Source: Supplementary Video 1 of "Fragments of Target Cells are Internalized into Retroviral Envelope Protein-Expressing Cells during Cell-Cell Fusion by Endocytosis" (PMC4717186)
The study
The authors ask how retroviral envelope (Env) proteins make cultured cells fuse with neighbouring cells that carry the virus receptor, using fluorescence, time-lapse and electron microscopy and inhibitors.

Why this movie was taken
It is the live-imaging part, to follow the dynamics of Env-induced fusion. Human HEK293T cells were transfected with R-Env (ecotropic murine leukemia virus Env lacking its R peptide, the form able to cause fusion) and GFP (green). Target cells are human TE671 cells expressing the receptor mCAT1, stained with cell tracker orange (orange/red), a small diffusible dye. The two were co-cultured in a glass-bottom dish one day after transfection. Single panel: transmission, green and red images appear overlaid. No inhibitor is mentioned and no control is shown. The printed clock (時間 = time) runs from 1Day 00:00 to 1Day 14:15, about 5 min per frame if the 172 frames are evenly spaced. Scale bar 100 µm.

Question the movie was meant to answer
How do the Env-expressing and target cells behave once together, and how do the shapes and the two labels change over time?

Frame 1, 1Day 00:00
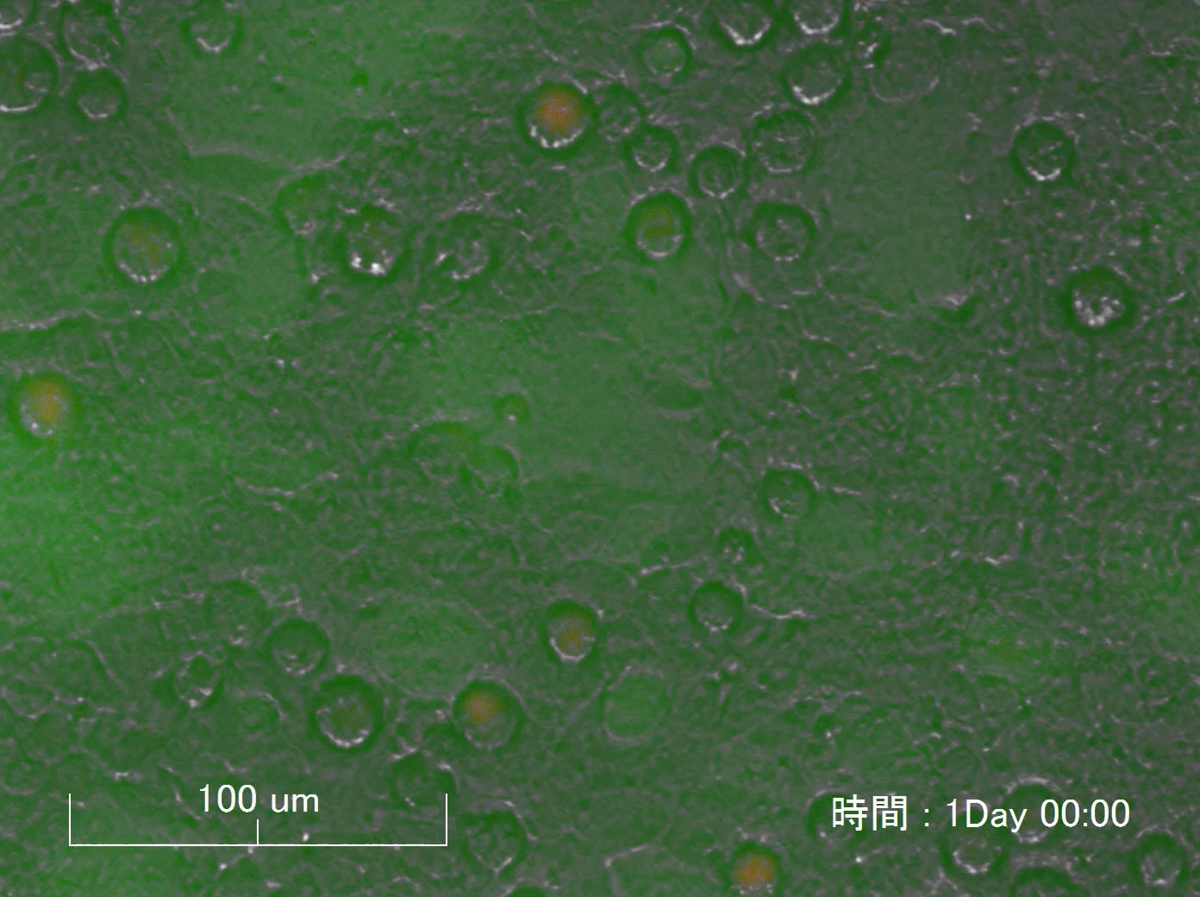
Two human cell populations have been put together so that retroviral Env can join their membranes. The HEK293T cells carry R-Env and GFP. From other work, the R peptide at the end of Env's cytoplasmic tail restrains fusion until the viral protease removes it, so R-Env is active from the start. Its surface subunit binds mCAT1, and its transmembrane subunit then inserts a fusion peptide into the target membrane and refolds, pulling the bilayers together until a pore opens. Human cells lack a usable ecotropic receptor, so only the TE671 cells given mCAT1 should be direct partners. Once pores open, contents can mix: tracker dye can pass a small pore, whereas GFP needs a wider one.

At this moment the targets look newly settled. Several tracker-bearing cells are still round, about 15–20 µm across, on a crowded, spread layer with diffuse GFP, and most hold their dye within a sharp outline. Other round cells show little or no tracker, so shape alone does not identify a target. A few smooth, GFP-containing areas span several cell widths without clear internal borders; these may be early syncytia or simply flat, tightly packed cells. Out-of-focus GFP haze over the layer means that apparent overlap of the labels does not yet prove mixing.

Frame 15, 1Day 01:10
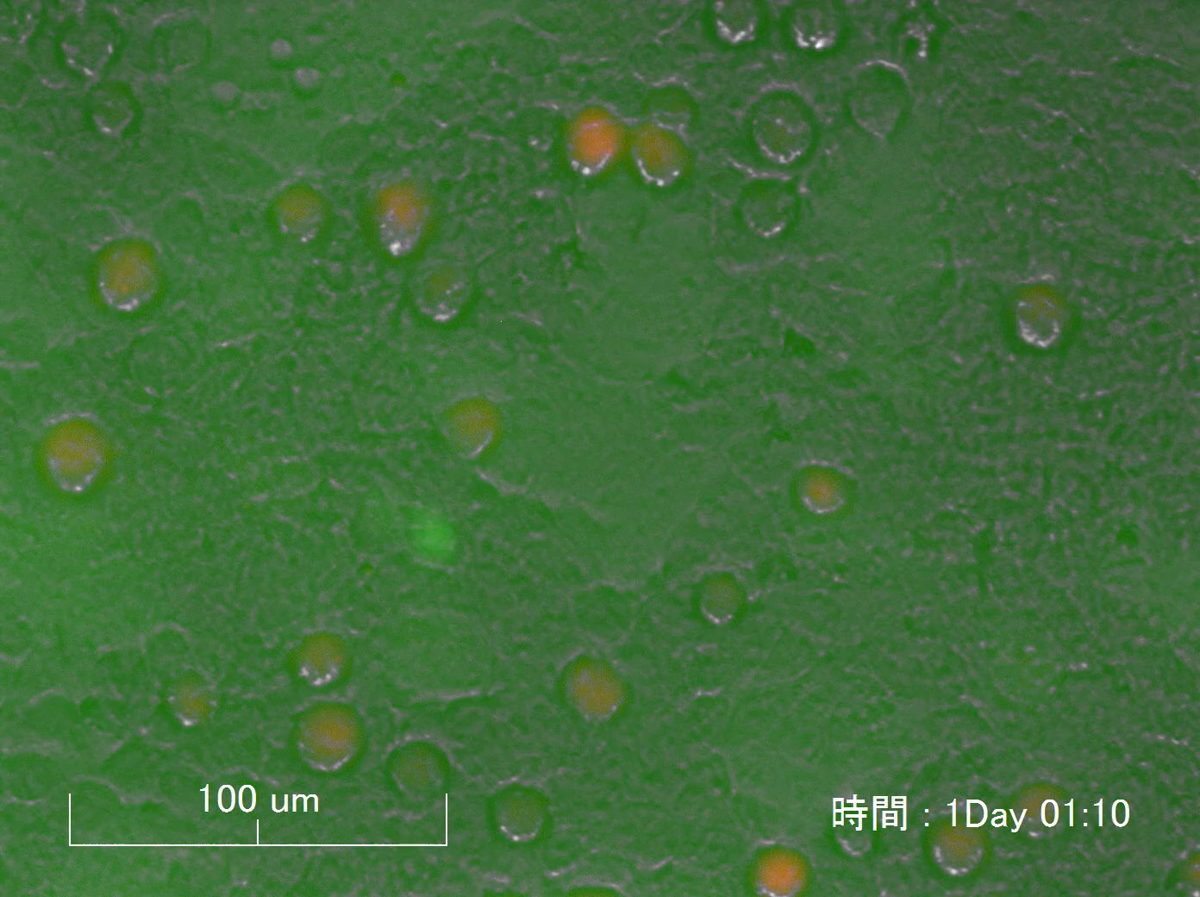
Most targets are still rounded and moving about on the crowded HEK293T layer, so this is mainly contact and searching, but one target has already gone through what looks like fusion. Low in the field, one of two neighbouring tracker-bearing cells lies at the edge of an oval, smooth area containing GFP. At 00:35 it is round and tracker-rich; at 00:40, still round, it has lost much of its tracker and gained GFP; by 00:45 it is gone. Neighbouring targets keep their tracker meanwhile. Protein entry followed within minutes by loss of the round body is what a widening fusion pore should produce. The partner is probably the smooth area, where the small amount of dye would be too diluted to see, so that area may be a large spread cell or an early syncytium.

Beside the smooth central area, two touching round cells become one between 00:25 and 00:35. The lost one shrivels without a clear label change, so fusion, detachment and overlap all remain possible.

Many round cells that seemed empty now show tracker. Dye transfer is an unlikely cause, because the bright targets do not dim in step; a change in focus as cells settle is more probable. A compact, GFP-rich body also appears from about 00:30 without obvious tracker, perhaps a strongly expressing cell rounding up.

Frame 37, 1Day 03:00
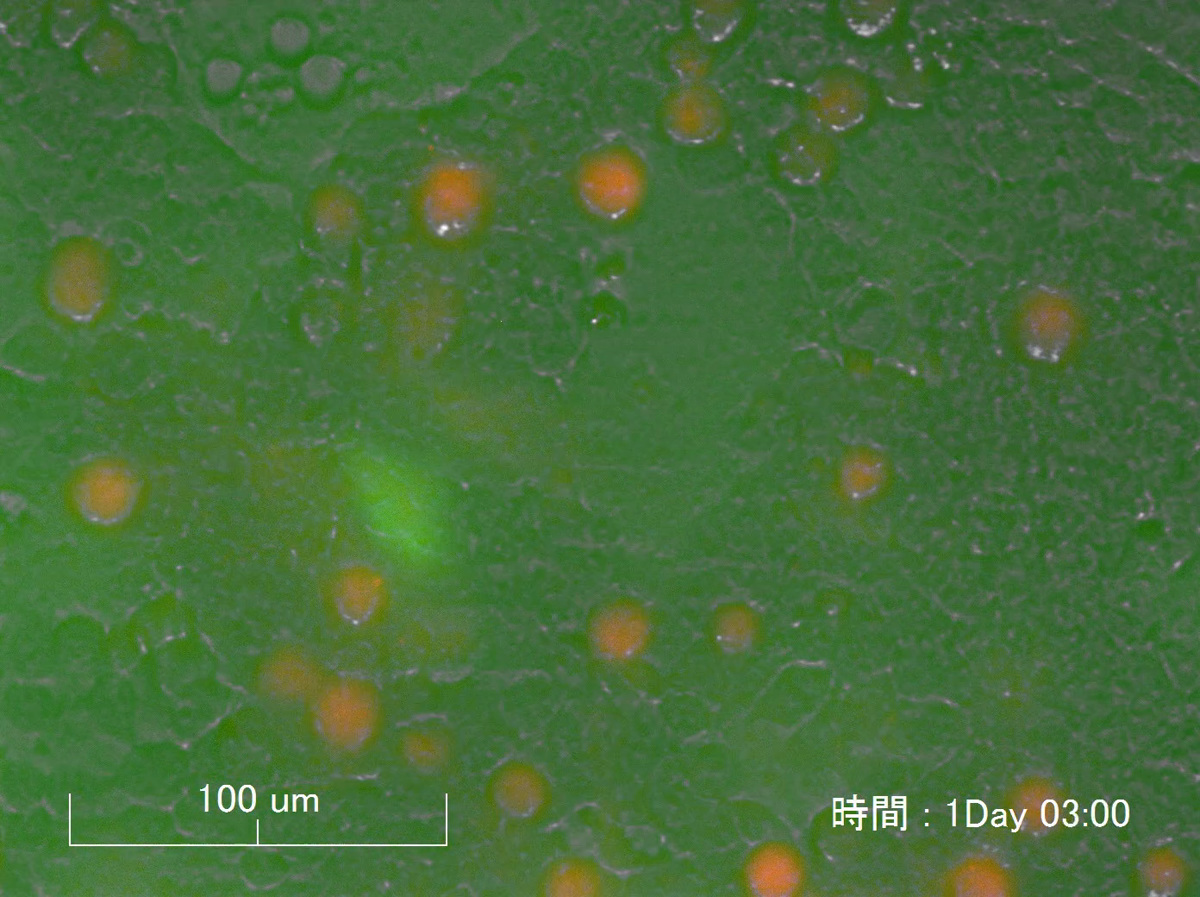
A second target has probably fused, this time with the compact GFP-rich body. The dim target beside the smooth central area loses its round outline at 01:25 as it dims. At 01:30 a wedge-shaped body carrying GFP and a little tracker lies between its former place and the GFP-rich body. Over the same frames the compact body loses GFP brightness, and GFP appears across a wider area next to it. A pore opening between the two, with contents and membrane then sharing one larger body, would explain this. Spreading of the GFP-rich cell as the target slid beneath it is still possible, because the target held little dye to trace. The enlarged GFP-rich cell is about 30 µm long by 03:00 and brighter again, so a boundary still separates it from its surroundings.

Elsewhere, joining the layer is slower and less certain. The target's upper neighbour loses its sharp rim from about 01:45 and is a flat patch of tracker by 03:00, through spreading, fusing or both, and diffuse tracker slowly becomes visible near the vanished target's place. The patches stay local, so tracker is not yet shared across the layer. Most bright targets remain round, so cells are not acting in step. Tracker also brightens in many unmerged cells, probably from focus or display.

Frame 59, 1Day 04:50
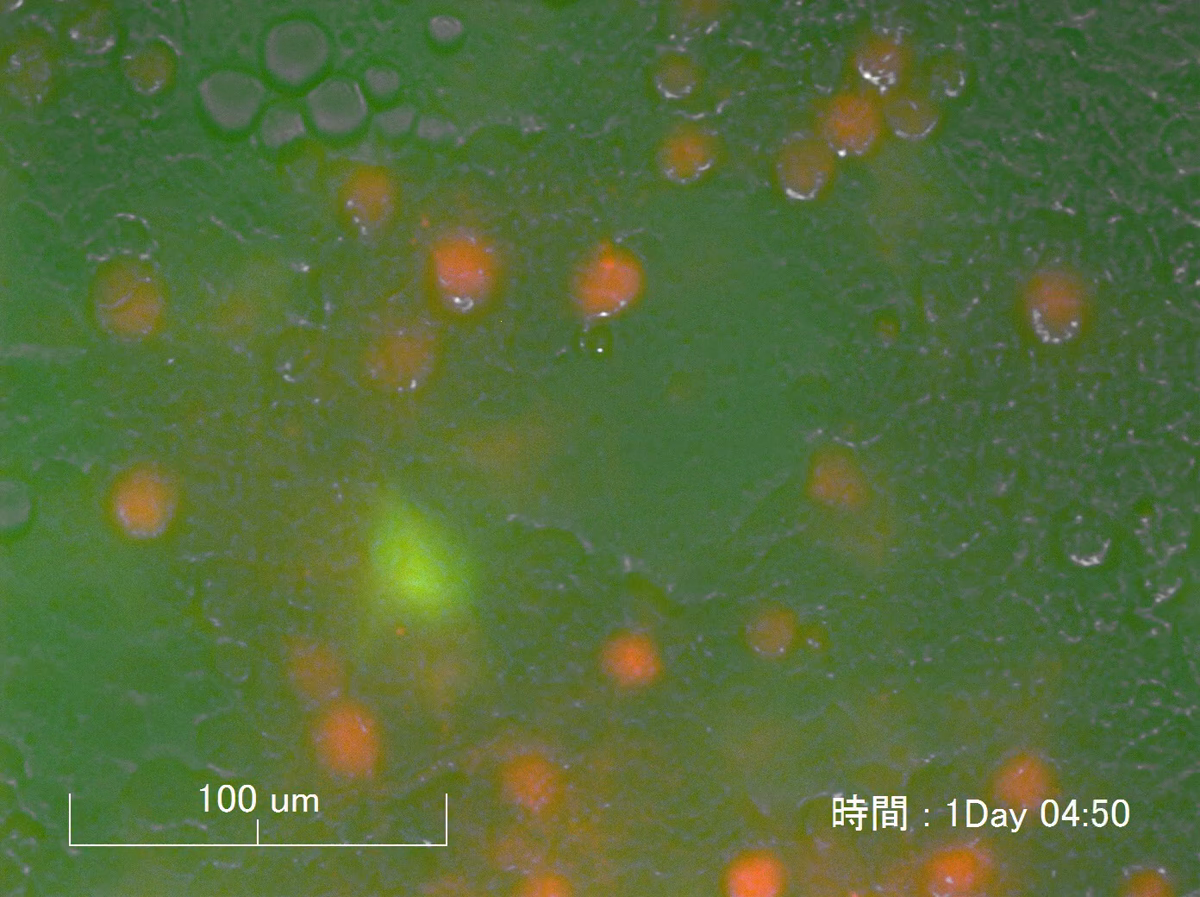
A target has fused with the GFP-rich cell, and the order of events is now visible. At 03:10 a round target about 16 µm across lies just below it and carries mainly tracker. At 03:15, still round, the target has filled with GFP, while the GFP-rich cell dims. By 03:20 the target has lost its outline and is being drawn into its partner, and by 03:25 it is gone. The GFP-rich cell then holds more tracker and regains its brightness as the two bodies combine. GFP entering within one five-minute interval, together with its loss from the partner, argues against overlap or bleed-through, and GFP is too large for gap junctions. The pore must therefore have widened enough to pass protein before the round cortex gave way. The merged cell keeps its labels, so it remains largely separate from the layer.

Elsewhere, diffuse tracker rises across the lower layer from about 03:30, probably from several targets sharing dye. The small target near the right of the layer softens its rim from about 04:35, with a faint tracker patch beside it, but its body persists. Many others stay round. The upper patch regains a rimmed outline by 04:50, so it had probably not fused.

Label-poor, smooth-walled compartments enlarge and multiply in a GFP-containing area; they are perhaps fluid-filled vacuoles or blisters.

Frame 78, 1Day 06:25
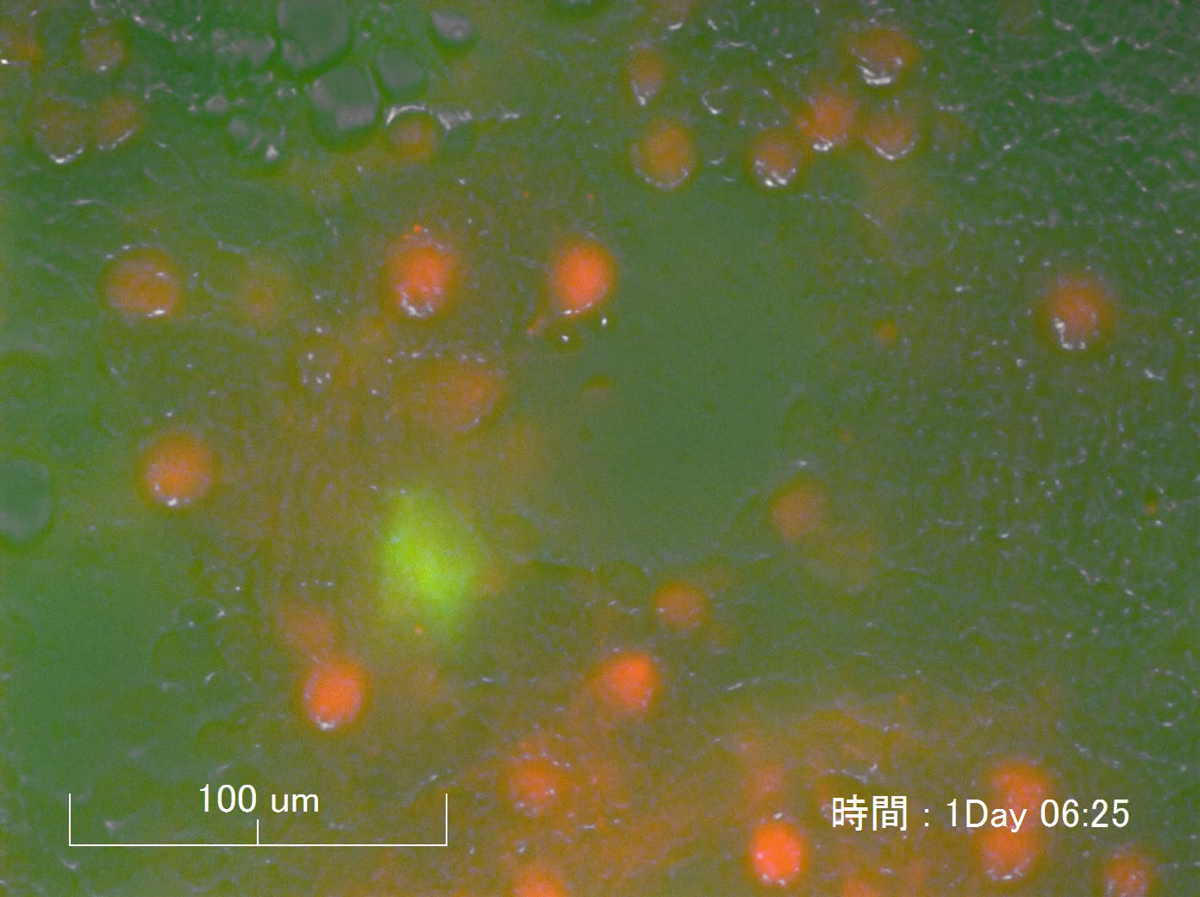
Tracker is now becoming shared across wider parts of the layer, as expected if fused cells join further neighbours and their cytoplasm mixes. It rises gradually across the lower layer and around the GFP-rich cell, while the smooth central area stays comparatively tracker-poor. That uneven pattern argues against a display change or free dye alone, and suggests that membranes still separate some regions. The remaining bright targets stay round without dimming, so the dye probably comes from cells that merged earlier; gap junctions could also pass it.

The dim target above the GFP-rich cell loses its rim by about 05:20, then widens to roughly 25–30 µm but remains a distinct patch, fitting spreading or incomplete mixing. One bright target puts out a short tracker-bearing process from about 05:55, perhaps an adhesion. The GFP-rich cell keeps its GFP and slowly enlarges, so the fusion at 03:15 has not opened it to the surrounding layer.

The label-poor compartments become angular and fragmented after about 05:40, so their earlier enlargement was not sustained; they may be collapsing.

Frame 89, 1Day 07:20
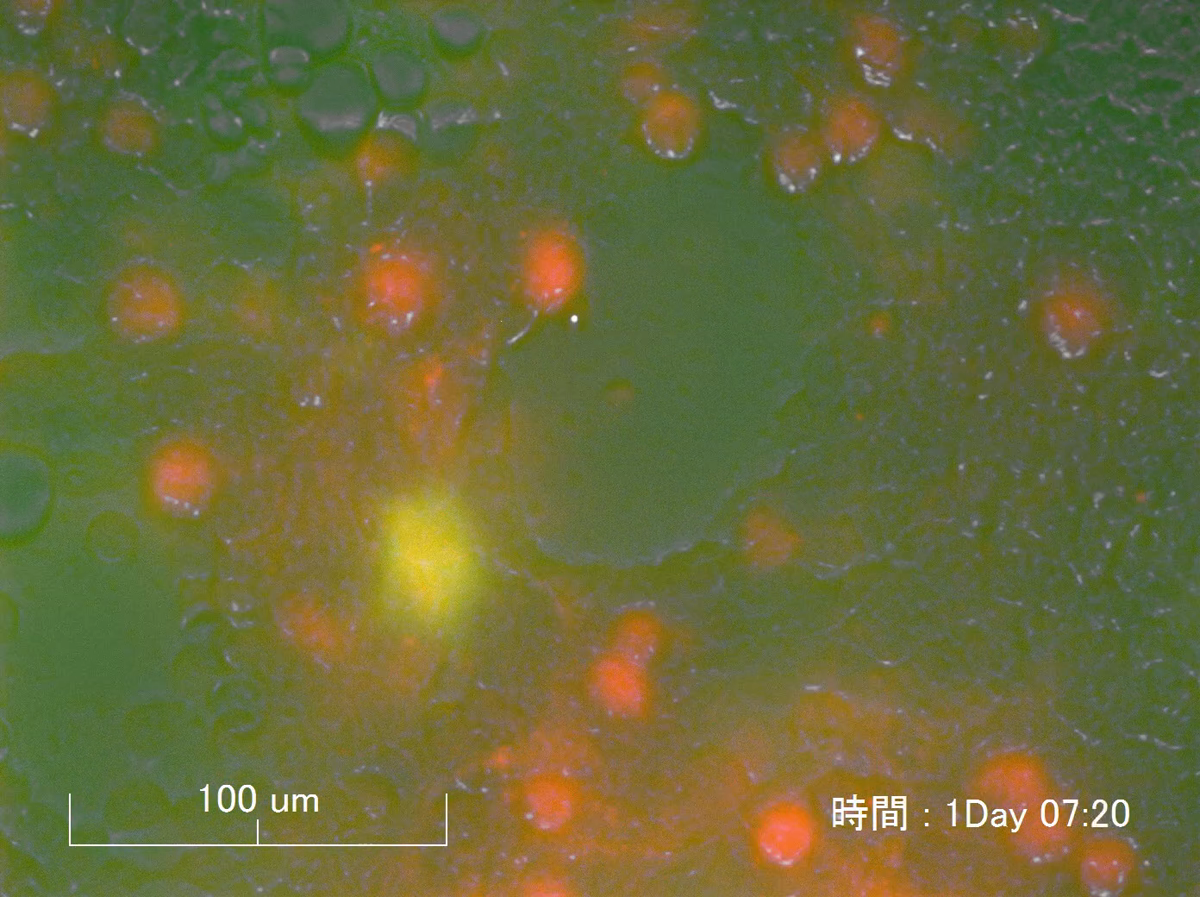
Another target has fused with the GFP-rich cell, repeating the 03:15 sequence more brightly. At 06:40 the target below it is round, about 17 µm across, and shows only tracker. By 06:45, still round, it contains abundant GFP, while its partner loses about a quarter of its GFP brightness above the layer and gains a little tracker. This two-way exchange within one five-minute interval means that a fusion pore widened enough to pass protein. The two cell centres are about 40 µm apart and their bright bodies do not touch, so the contact was probably a thin process or flattened margin.

Shape follows content, as before: the target elongates into its partner by 06:50 and is absorbed by about 07:00. Membrane tension and cortical remodelling probably help widen the opening and pull the bodies together. The joined cell recovers its GFP brightness as the target's contents arrive. It becomes compact, with the two labels nearly evenly blended by 07:20, and its cytoplasm remains largely separate from the layer.

Most other targets stay round, and the smooth central area remains tracker-poor within a sharper border. The label-poor compartments look rounded again, so my suggestion of collapse was premature.

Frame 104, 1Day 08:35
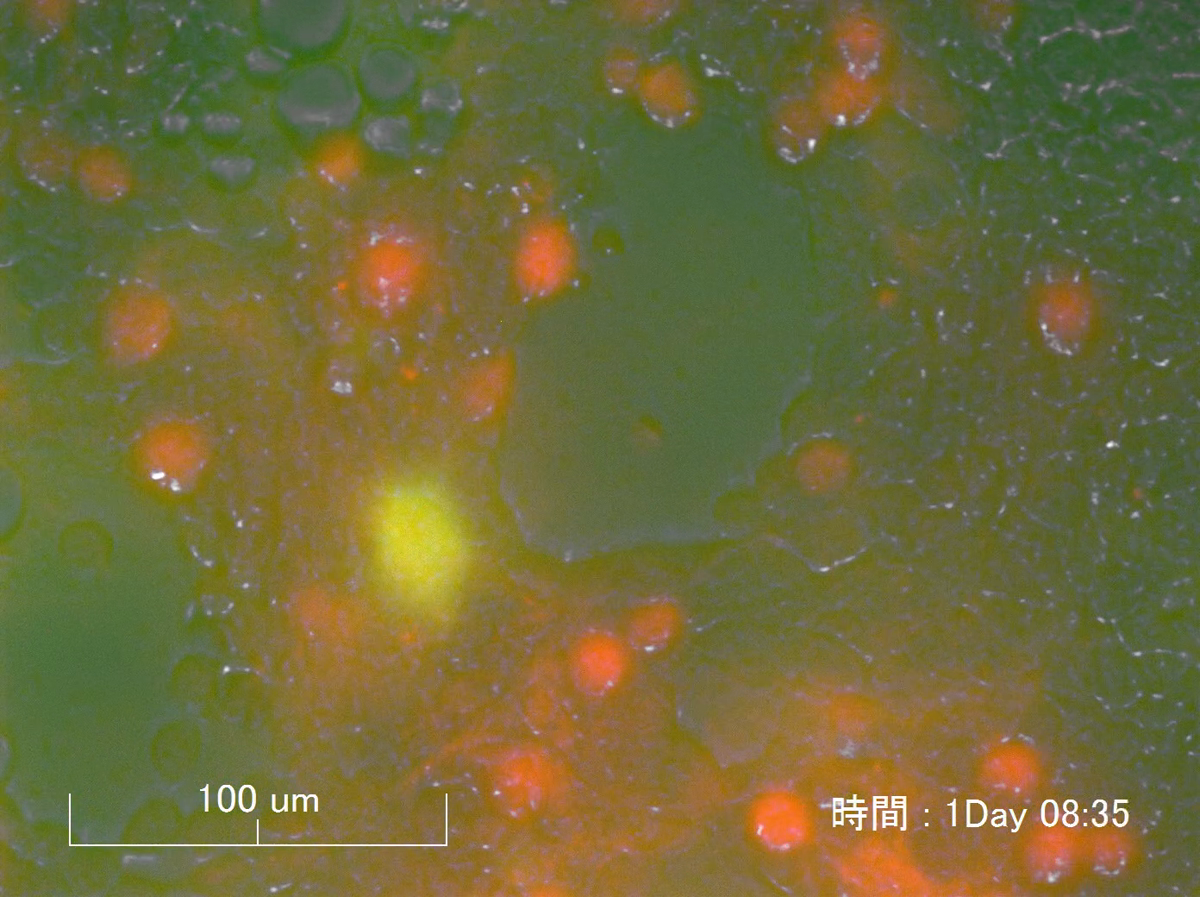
The merged cell is settling into one compact body whose contents are already mixed. Its two labels were nearly evenly blended by 07:20, about half an hour after the bodies joined, as free diffusion would allow, and they do not separate again. Tracker falls slightly relative to GFP by 08:35, so the tracker-rich look of the centre fades; continued GFP synthesis would fit. Its lasting brightness still suggests little exchange with the layer.

No equally clear fusion follows. Two touching targets below it pivot and partly separate, both still round. This fits a need for Env on one side and receptor on the other: mCAT1-bearing cells touching each other should not fuse. A target near the bottom becomes broader and ragged, by spreading or merging.

The tracker patch above the merged cell gathers and shifts to the smooth area's edge, favouring a separate, moving cell over the incomplete mixing I suggested.

That border sharpens further, and another curved margin appears lower right. The layer may be contracting from bare glass, so out-of-focus GFP could have made the smooth area resemble a syncytium; a thin fused sheet remains possible.

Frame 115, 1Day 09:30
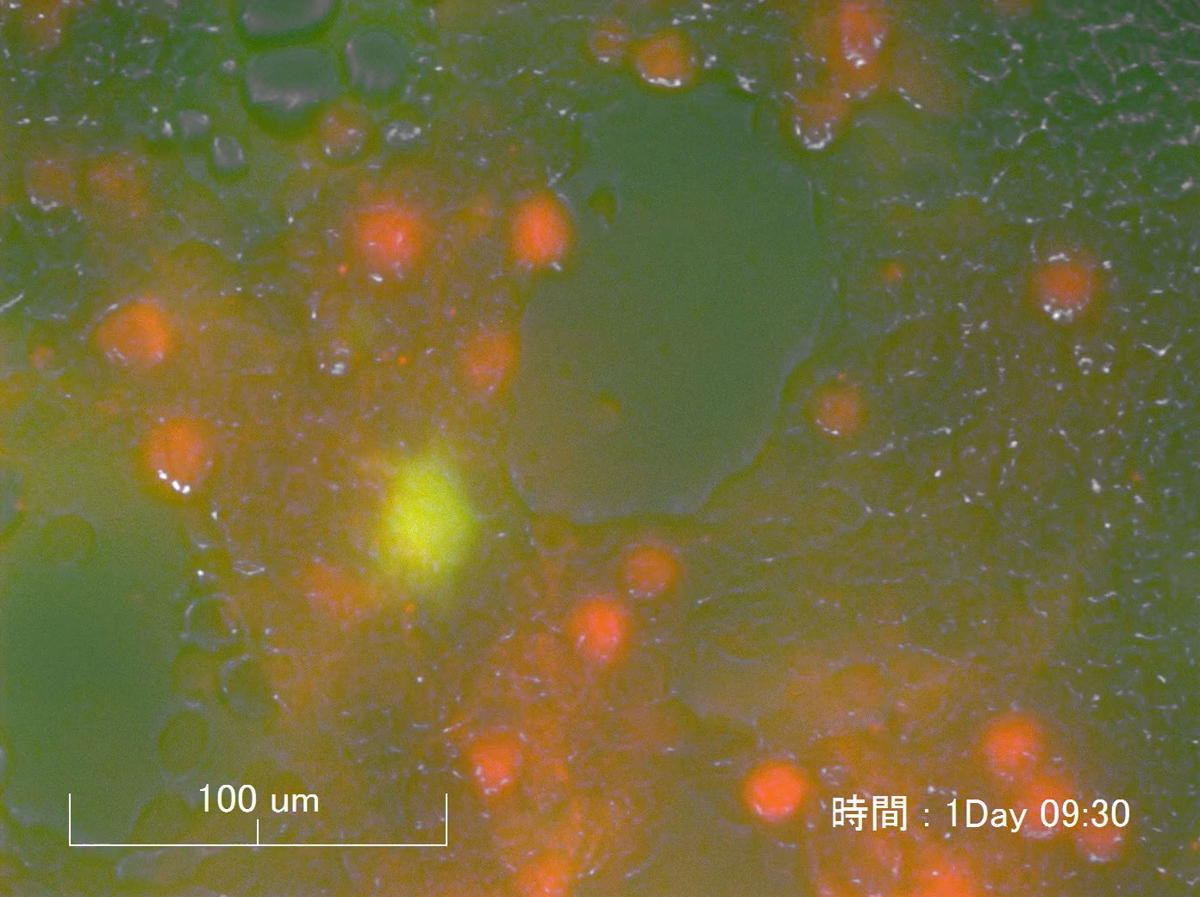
The layer now seems to be reshaping under tension and sharing more tracker, while no new fusion is as clear as the 06:45 one. The merged cell keeps both labels but turns from a smooth oval into an angular body with short points, probably where adhesions to its neighbours resist cortical pull. Fine parallel lines between the smooth area and the lower-right margin also suggest stretching.

The ragged target near the bottom regains a compact outline by about 09:00, so it had not fully merged as I allowed. Tracker nonetheless strengthens in the layer around it, probably from cells absorbed earlier. The brighter of the two paired targets draws out a short tail around 09:00 and rounds up again by 09:30, so that contact produced no visible content transfer.

Beside the label-poor compartments, one target dims after about 09:10 yet keeps a round rim. Dye loss through a small pore would fit, but so would leakage or a focus change; the absence of clear GFP entry leaves fusion unproven.

